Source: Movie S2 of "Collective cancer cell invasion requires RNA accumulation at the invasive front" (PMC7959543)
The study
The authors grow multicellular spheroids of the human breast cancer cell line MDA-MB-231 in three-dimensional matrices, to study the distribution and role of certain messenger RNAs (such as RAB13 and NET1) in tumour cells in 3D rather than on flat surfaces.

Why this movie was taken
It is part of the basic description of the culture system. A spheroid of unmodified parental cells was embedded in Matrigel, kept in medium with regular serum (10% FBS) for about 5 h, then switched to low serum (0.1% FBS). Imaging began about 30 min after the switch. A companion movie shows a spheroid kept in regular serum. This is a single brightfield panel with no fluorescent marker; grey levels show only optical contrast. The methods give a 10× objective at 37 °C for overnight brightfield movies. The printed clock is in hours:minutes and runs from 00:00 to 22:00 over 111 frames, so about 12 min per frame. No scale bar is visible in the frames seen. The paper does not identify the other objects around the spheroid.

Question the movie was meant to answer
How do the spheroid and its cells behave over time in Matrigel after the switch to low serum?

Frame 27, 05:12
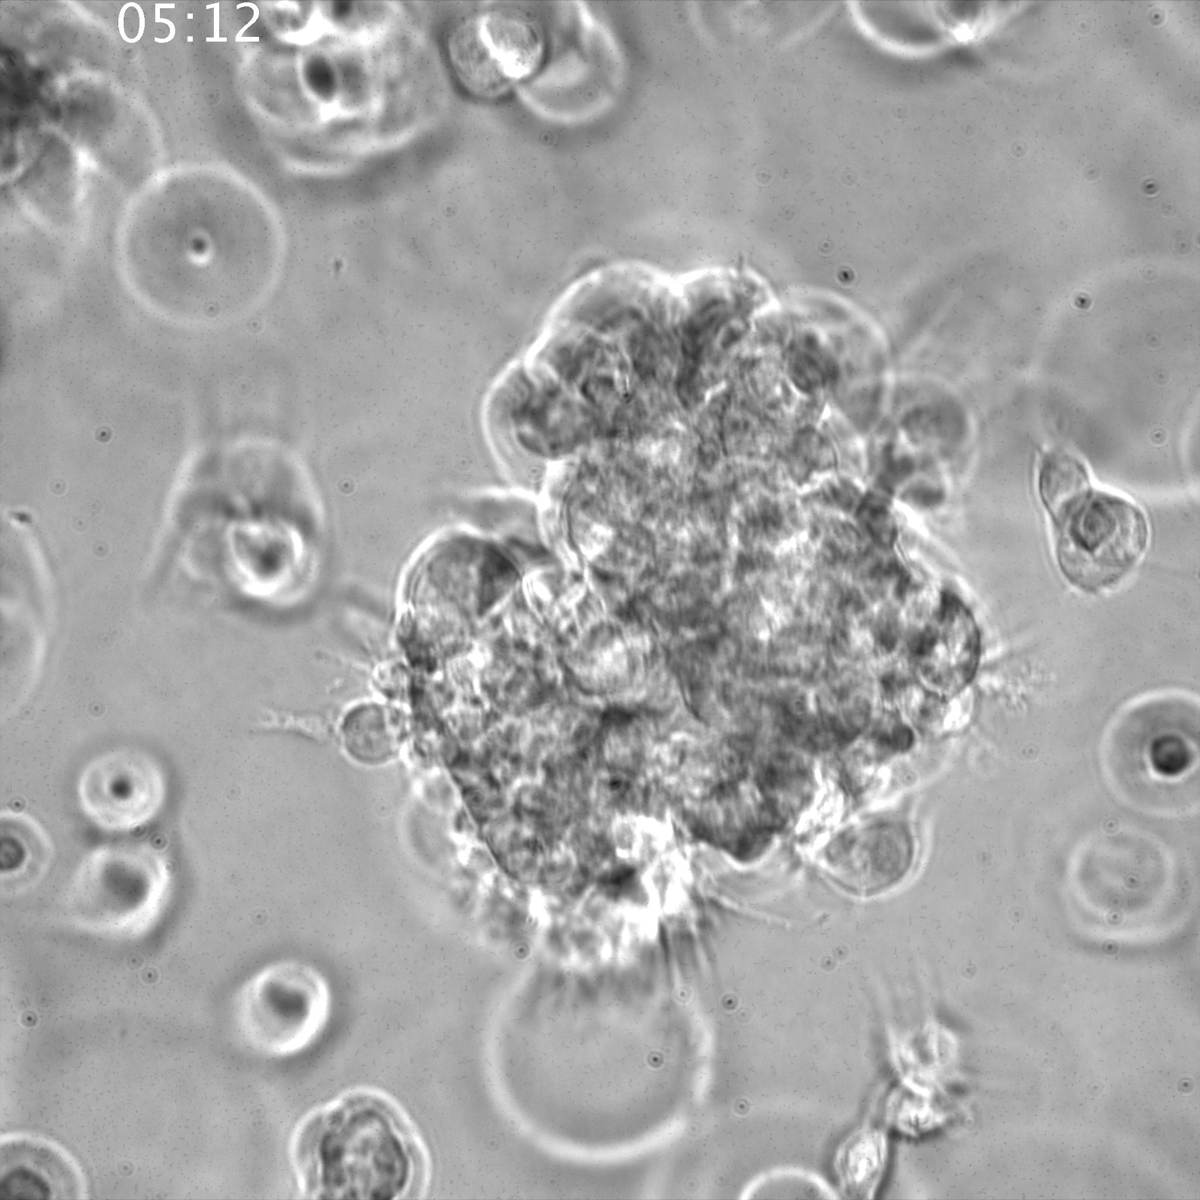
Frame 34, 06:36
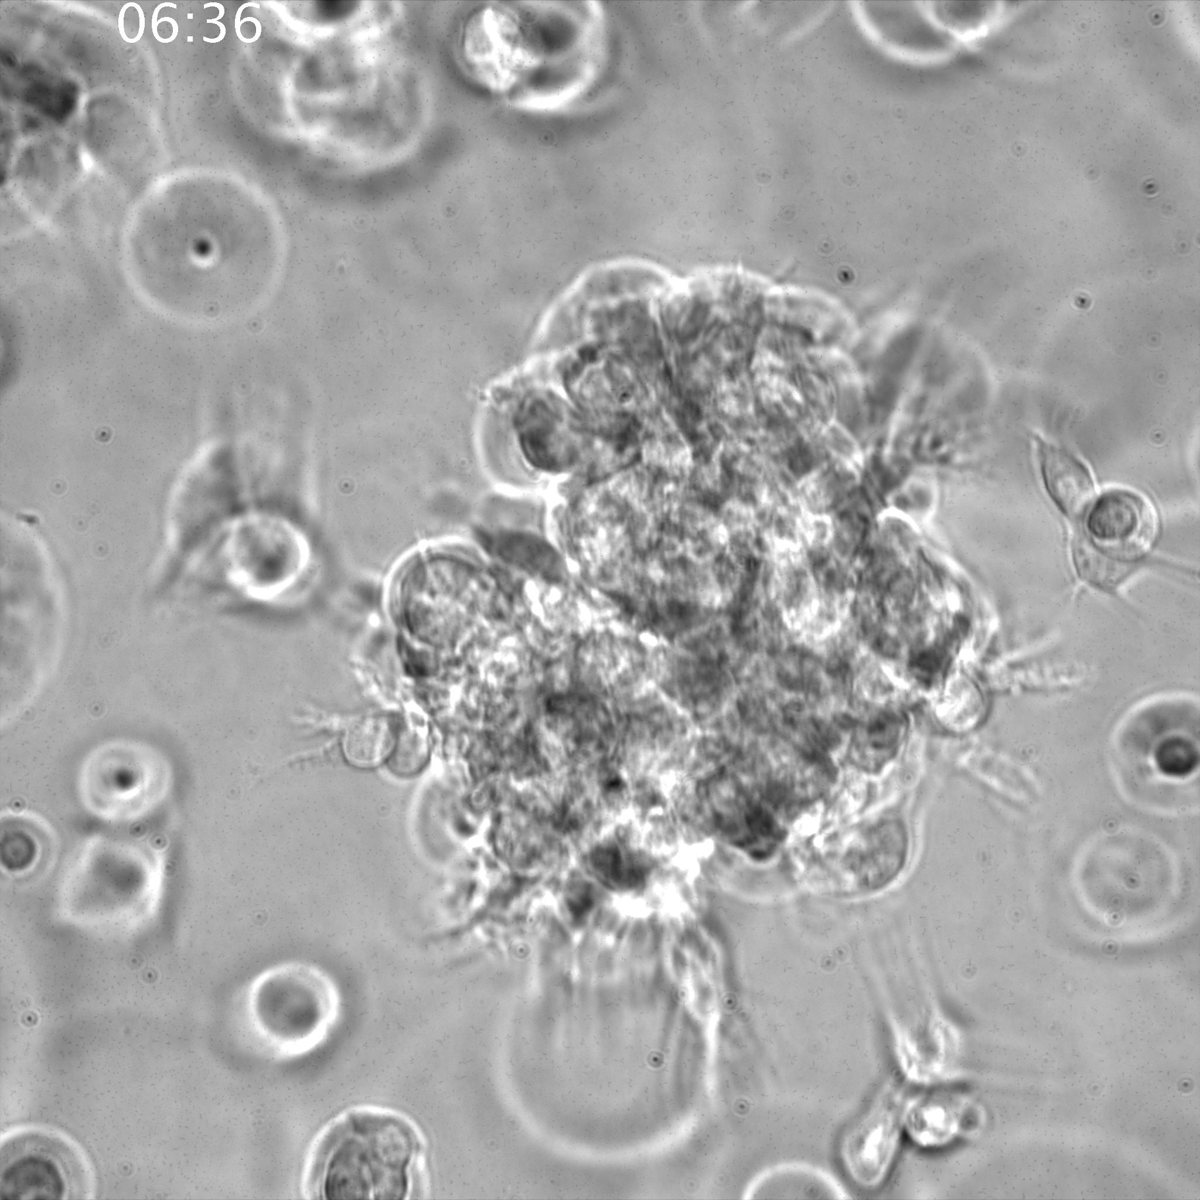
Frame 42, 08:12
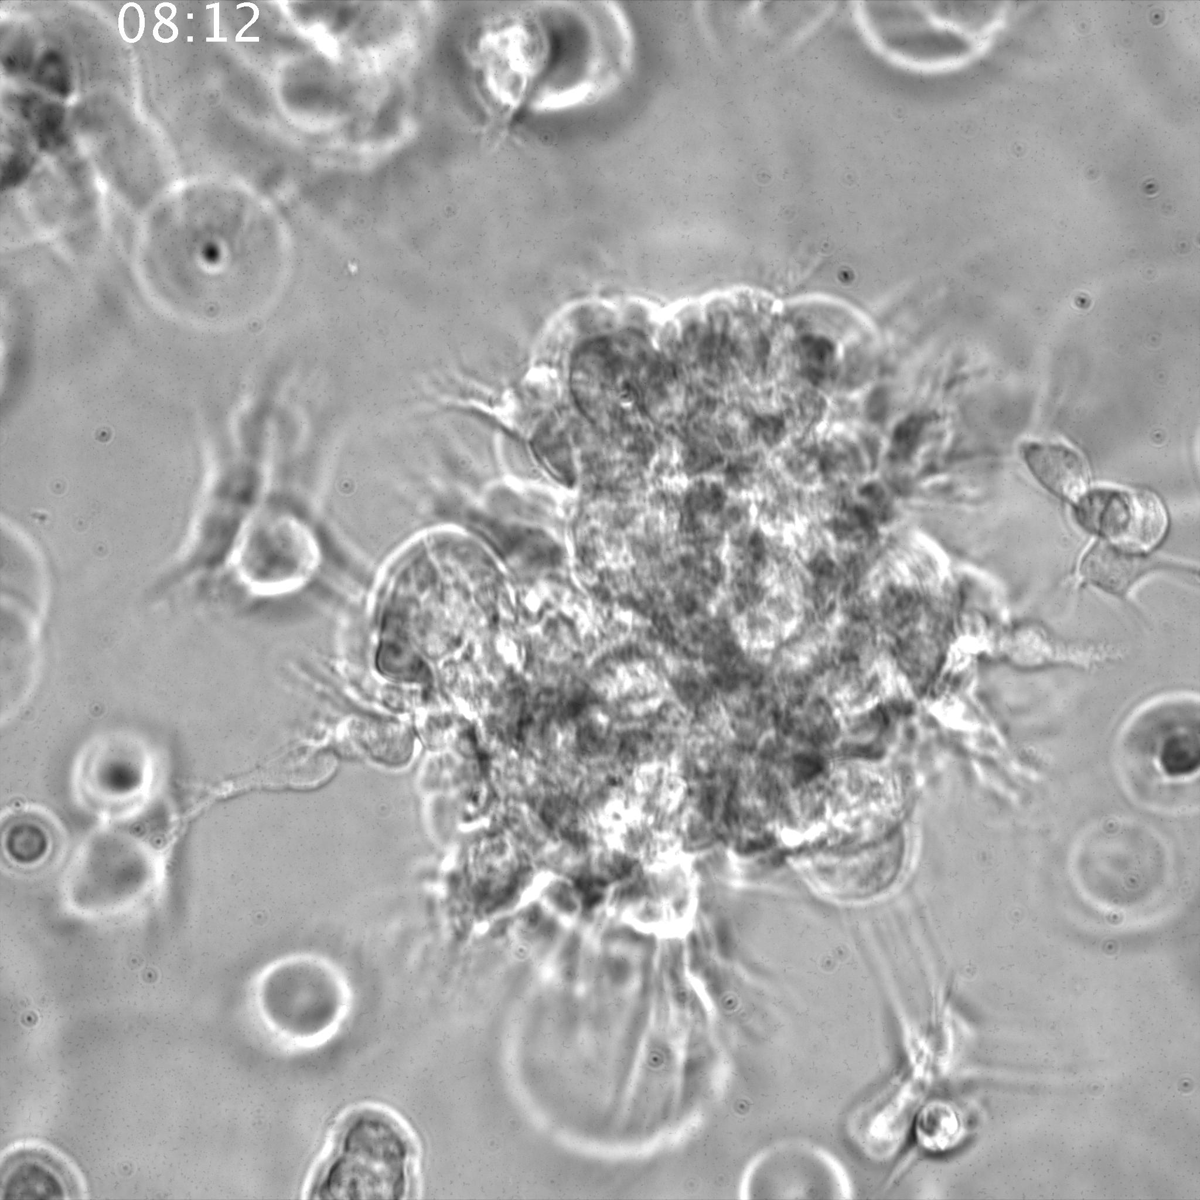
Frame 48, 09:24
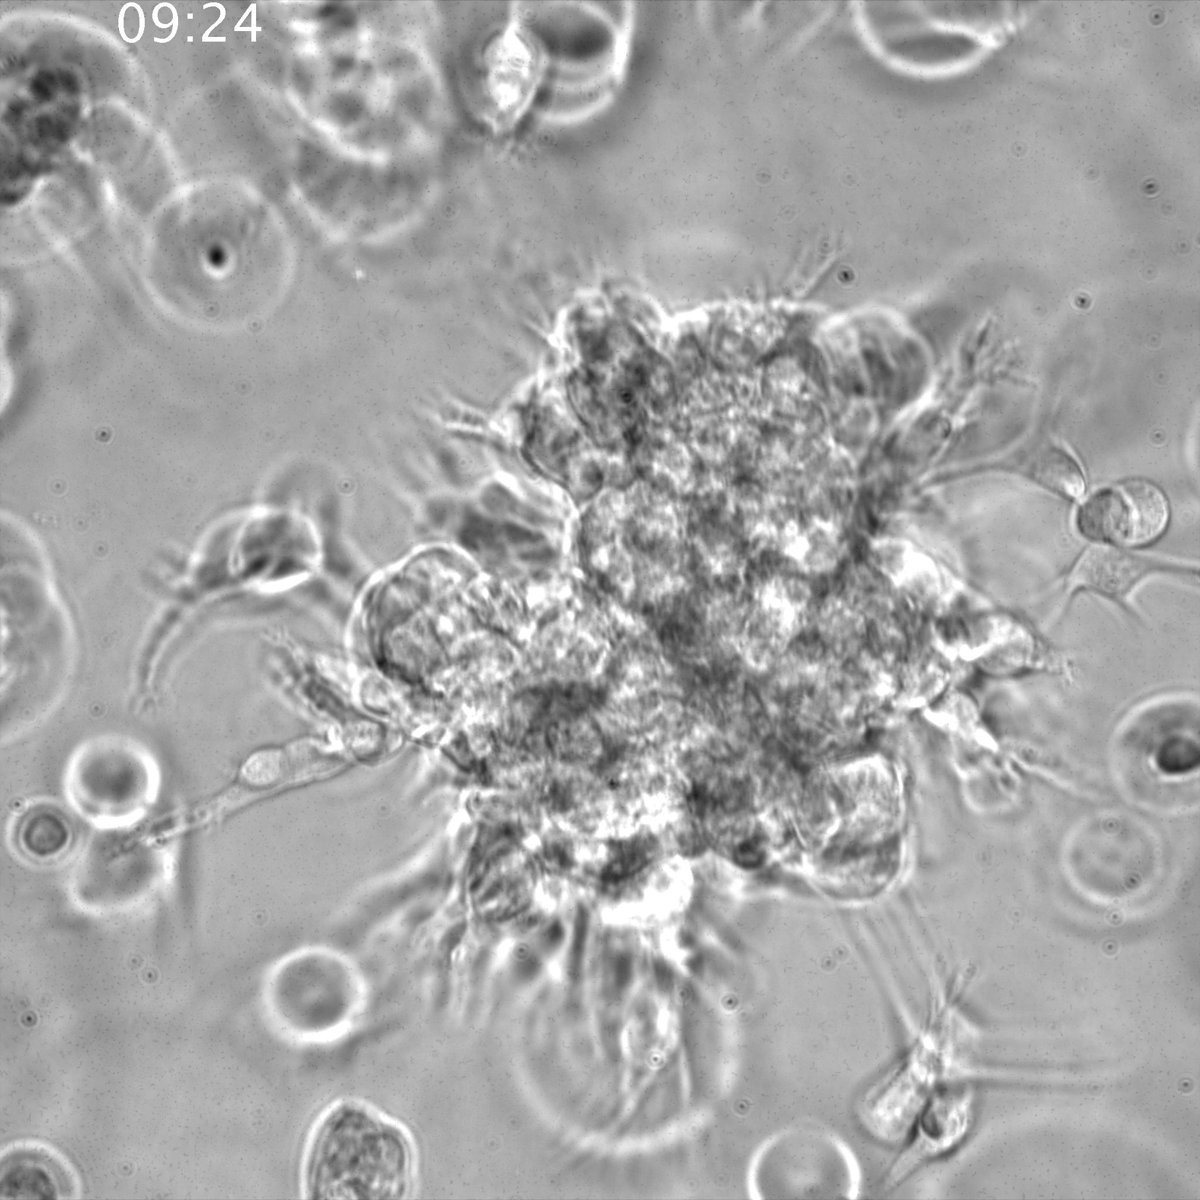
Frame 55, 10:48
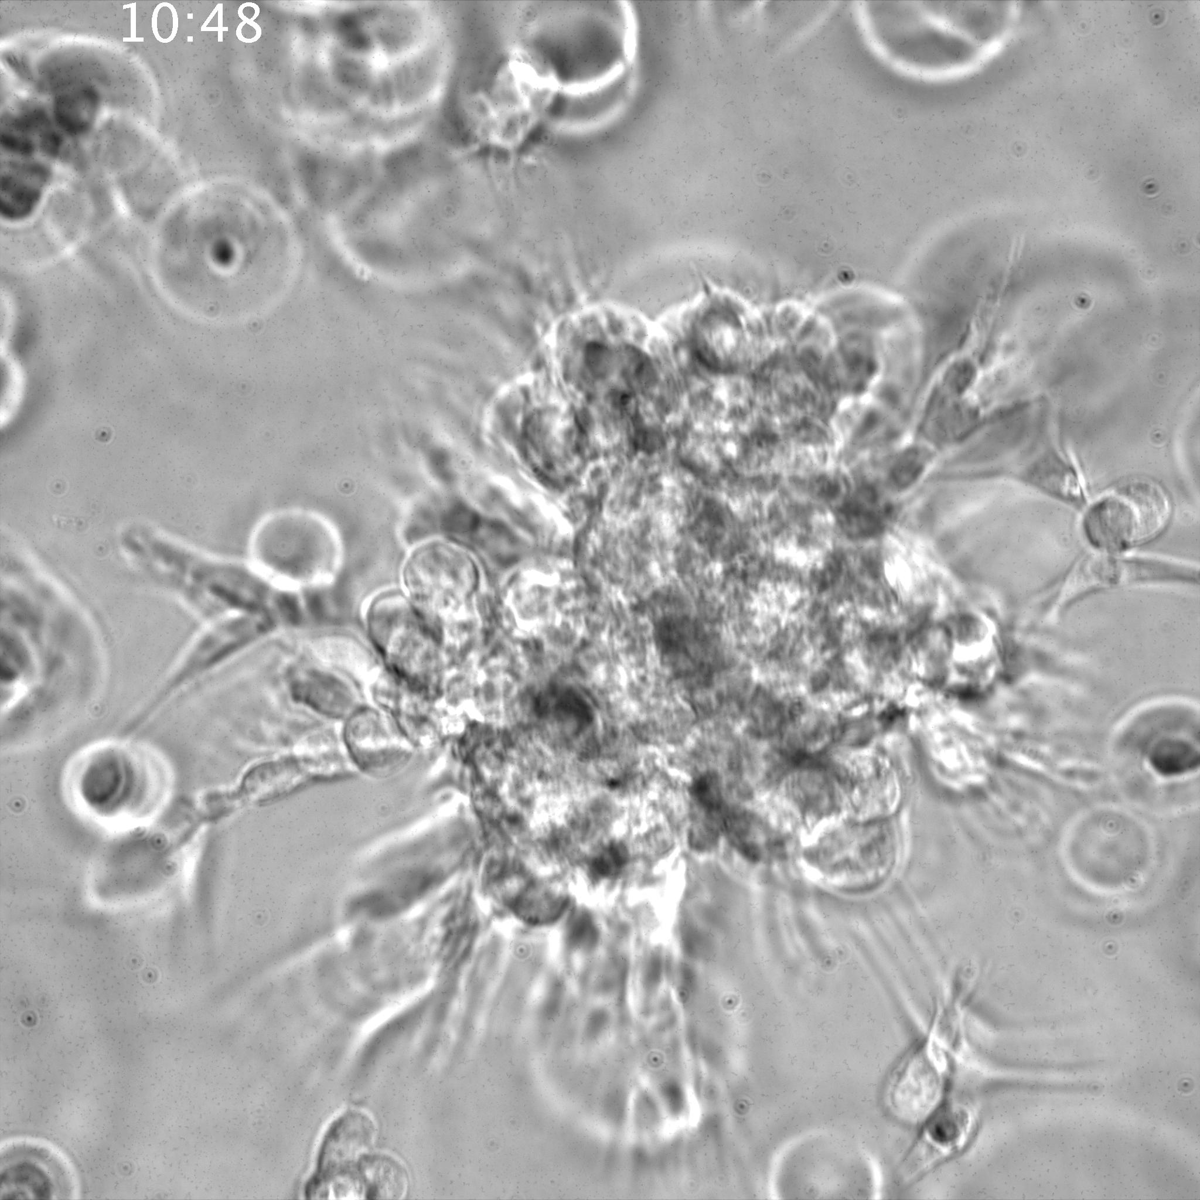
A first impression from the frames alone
An outside cell becomes a strand leader with its front facing away from the spheroid. Seen: this cell is round at first and carries parallel hairs that do not point outward from the mass (about frames 23-41). By frames 45-48 it has an outward-curving arm, by 54-57 two outward arms, and its rear then becomes continuous with the lobe. It heads the broad strand from about frame 67 on. Fine hairs from the lobe point toward it from about frames 23-26, before the repolarisation. Inference: touch or tension from the lobe may set its rear, as in contact inhibition of locomotion, so leaders may be recruited from outside as well as selected from the cluster. A background of collective invasion from a spheroid does not predict leaders of outside origin.

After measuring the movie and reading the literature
A bystander cell may head an invading strand
In one tumour-cell ball spreading into gel, one neighbour (a cell or pair that began outside the ball) appears to swing its front outward and become the tip of a strand, but a single blurry view cannot prove this, and nothing shows that touching the ball caused it.

What is missing comes first: there is no z information, no label for where a cell came from, and no test of contact or tension. Origin and cause are therefore inferred, from one event in one movie.

The first reader's sequence is largely there, but the cell was misidentified. Beside the side lobe lie at least two overlapping objects. A bright round one stays round to the end and never leads. The active one starts as a larger, defocused disc clear of the spheroid and may be one cell or two. It first carries long processes running along, not away from, the spheroid surface. At frames 42-51 these retract while an arm grows to the lower left; a second arm appears at 48-52. By 53-54 dark material runs from the arms to the lobe. A nucleus-like body then moves about 30 um outward in 2.4 h along the second arm, a broad strand thickens behind it, and the first arm withdraws.

Of six outside objects examined near this spheroid, one was followed as the head of a strand. Two others come to lie in or along strands without being shown to lead; strands reach two more. In S5 one labelled outside cell links to the spheroid and lies in a cable afterwards. Against this, in S3 a detached-looking leader had come out of the spheroid on a thin tether, so a lobe cell on the same route remains possible. The full finding repeats in none of four other movies.

The causal claim is weak. Processes from the lobe bridge the gap in projection at about 37-41, shortly before the turn. But faint lower-left hairs were present at 25-37, and three of four outside objects with readable processes do not fit: the right doublet points away before visible contact, the lower-right cells point two ways, and the top cell points toward the spheroid. The automatic contact measure failed.

The paper shows this neighbour unlabelled in Fig. 1A, and the passages read do not discuss outside cells or leader origin; other figure images were not opened. The nearest paper opened describes facilitator and probe cells building cables between Matrigel aggregates. What is left as new is one possible case of a bystander heading a strand. Mixing two colours of cells and imaging in z would settle it.

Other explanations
1. Contact or tension from the lobe sets the rear (first reader). For: 1 of 4 outside objects with readable processes (L) turns after the gap is bridged in projection. Against: 3 of 4 do not follow this pattern. Right doublet points away by about 29-32, before visible contact at 45-50; lower-right triplet points both to the right and toward the spheroid at 29-35; top neighbour points toward it. L itself had weak SW hairs at 25-37. In S5 an outside clump has an outward process at frame 1, contact history unknown. The cells stay joined, unlike usual contact inhibition. About 0.1.
2. A lobe cell crawls out under R along L's path. For: dark material from lobe to arms at 53-54; S3 precedent, 1 event. Against: the arms trace back to L before the band under R is continuous. About 0.3.
3. Projection only, no join. For: no z, different focus. Against: they come into focus together and stay one strand to the end. About 0.1.
4. Two outside cells, one per arm. For: two lumps at 39-42, separate bodies in each arm at 54-55. Changes the count, not the outside origin; overlaps with the best explanation. About 0.35.
5. Duplicate frames, splice or drift. Against: frame differences 7.0-14.3, none near zero. Under 0.03.

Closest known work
Nearest opened: PMC4366230 (2015, passages read). Tumorigenic lines in 3D Matrigel; 'facilitator' and 'probe' cells extend between aggregates, meet end to end, form a cable that other cells follow, and contract. Same: Matrigel, processes meeting, cable built on the link. Differs: cells exit aggregates after about 100 h and pull aggregates together. Left as new: one possible case, within 14 h, of a neighbour of outside origin heading a strand with its front away from the spheroid.
PMC13768457 (2026, passages read): MDA-MB-231 spheroids in basement membrane extract; peripheral aggregates of unclear origin (emerged or converged) precede protrusions. Same: cell line, origin left open. Differs: aggregates, no single-cell polarity.
PMC10411857 (same system, passages read): nothing on outside origin found.
PMC2913244, PMC4552721 (not opened, abstracts): contact-dependent polarity and contact inhibition in neural crest; the idea in rival 1, in embryo cells.
PMC6590889, PMC5338862 (not opened, abstracts): coalescence in Matrigel. PMC8375131 (not opened, abstract): fibroblast-led strands, leaders of another cell type.

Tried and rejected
Bright ring as leader: rejected, it stays round and separate. Contact timing from texture on the lobe line: rejected, saturated from frame 13, and the blank line is noisy. Hough tracking as a precise measure: rejected, low scores. S3 as a repeat of outside origin: rejected, the cell came out of the spheroid. S1 as a negative control: rejected, few outside cells and no strands. S4 as a test: coarse view only, not scored. Literature searches gave no direct match; a limited search does not show absence.

